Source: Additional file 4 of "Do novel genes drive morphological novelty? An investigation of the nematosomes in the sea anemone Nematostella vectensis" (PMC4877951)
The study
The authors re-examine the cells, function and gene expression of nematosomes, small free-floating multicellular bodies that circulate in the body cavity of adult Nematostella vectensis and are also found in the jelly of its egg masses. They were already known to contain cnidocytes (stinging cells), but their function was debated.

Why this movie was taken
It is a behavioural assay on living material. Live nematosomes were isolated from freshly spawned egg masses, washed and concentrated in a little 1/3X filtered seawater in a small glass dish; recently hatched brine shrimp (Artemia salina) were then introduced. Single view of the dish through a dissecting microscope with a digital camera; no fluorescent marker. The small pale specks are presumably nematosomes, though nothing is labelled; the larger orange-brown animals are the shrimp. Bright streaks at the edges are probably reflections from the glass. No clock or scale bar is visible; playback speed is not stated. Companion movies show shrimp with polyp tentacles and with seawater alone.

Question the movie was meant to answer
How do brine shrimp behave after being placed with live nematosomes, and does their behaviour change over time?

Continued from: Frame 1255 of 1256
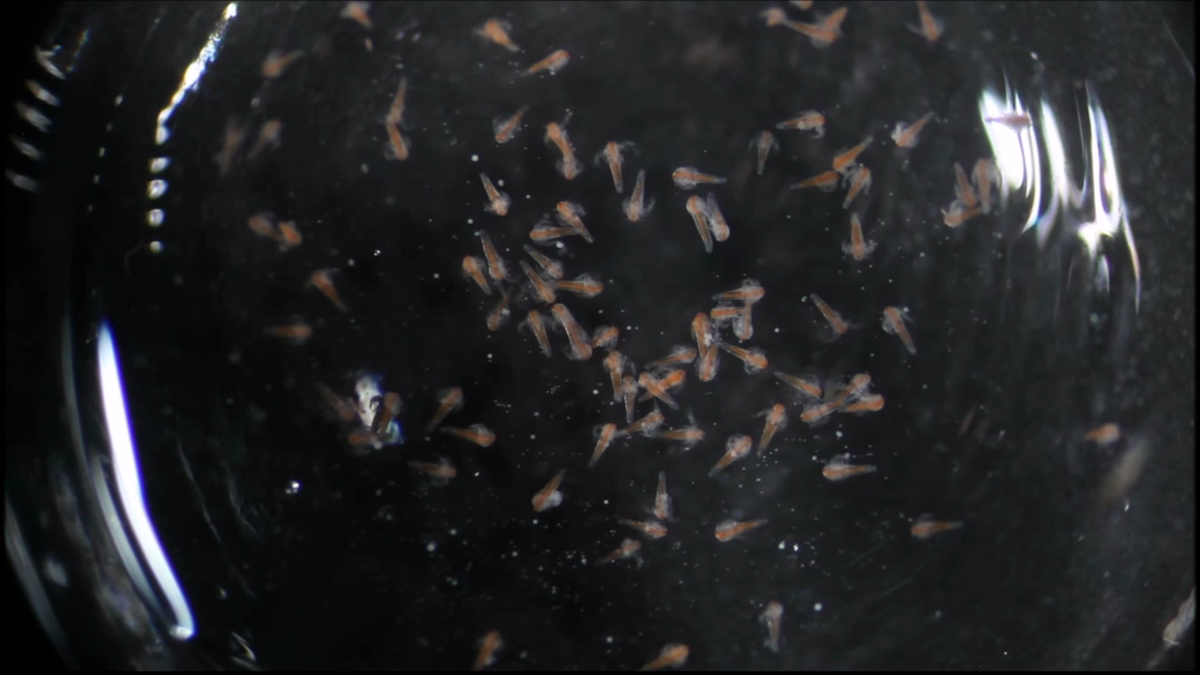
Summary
Nematosomes are free-floating balls of cells carrying cnidocytes, whose single-use capsules fire threads that can snag or envenomate prey. Artemia larvae swim by beating their antennae, so either effect should reduce travel. No clock is shown, so times are frame numbers.

The presumed nematosomes lay dispersed and almost still before a pipette delivered shrimp around frame 172, with a second load at about 232–241. The first jet roughly halved the specks in the patch it swept. By 250–262 the shrimp swam in all directions, and they spread through 313. A few held station by 442, more by 568 and at least eight by 727. Most of the crowd had stalled by 886, and by 1255 almost none travelled, though some still pivoted with antennae spread.

The specks did not visibly pursue shrimp, but shrimp moved them: small ones under the crowd were displaced, a conspicuous one was carried on a shrimp around 427–442, and from about 690 one animal kept a granular clump of speck-sized grains. Accumulating snags or venom would fit the animal-by-animal loss, but no thread or discharge was resolved.

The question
Behaviour clearly changes: shrimp swim actively and disperse at first (250–313), individuals progressively lose net travel (442–727), and most stall by 886, with near-standstill from 1204 to 1255. The share of shrimp area holding still for 30 frames rises from about 1% at 313 to 15% at 568, 41% at 727, 61% at 886 and 87% at 1255. There is no abrupt general paralysis, and weak pivoting persists.

In the companion movie of seawater alone this share stays near 5% and shrimp keep swimming over a similar number of frames. That favours a nematosome effect over salinity or fatigue alone. It is one dish with fewer shrimp and no clock, so crowding or batch differences remain possible. Cnidocyte discharge is not seen, two deliveries blur exposure times, and death cannot be judged from stillness.

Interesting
1. The thinning of specks comes mainly before the slowing. In the jet-swept patch their density falls by half by 187 and little more afterwards; in the lower dish it falls by about a quarter, mostly between 313 and 442, then levels off. Flow explains the first loss; stirring or pick-up by swimmers could explain the second. Overlying bodies make the counts approximate. Label nematosomes and count those on antennae.

2. A pale clump appears on one shrimp when another crosses it around 680, moves with its host, and stays to the end. A third shrimp swims across it around 785 and stalls there by about 850, whereas earlier stars came apart. Nematosomes stuck together and to prey would do this; adhesive jelly debris might too. The attachment is fairly certain, its identity is not. Examine such clumps at high magnification and stain for capsules and threads.

3. Two shrimp pivot beside a single speck: one from about 424 to 520, dragging it half a body length, and one keeps its tail at a speck from 640 to 877, swings off, and returns by 985. This suggests tethers, so travel may fail before stroking does; coincidence is possible. Film antennal beats at high speed, comparing intact nematosomes, discharged ones and seawater alone.

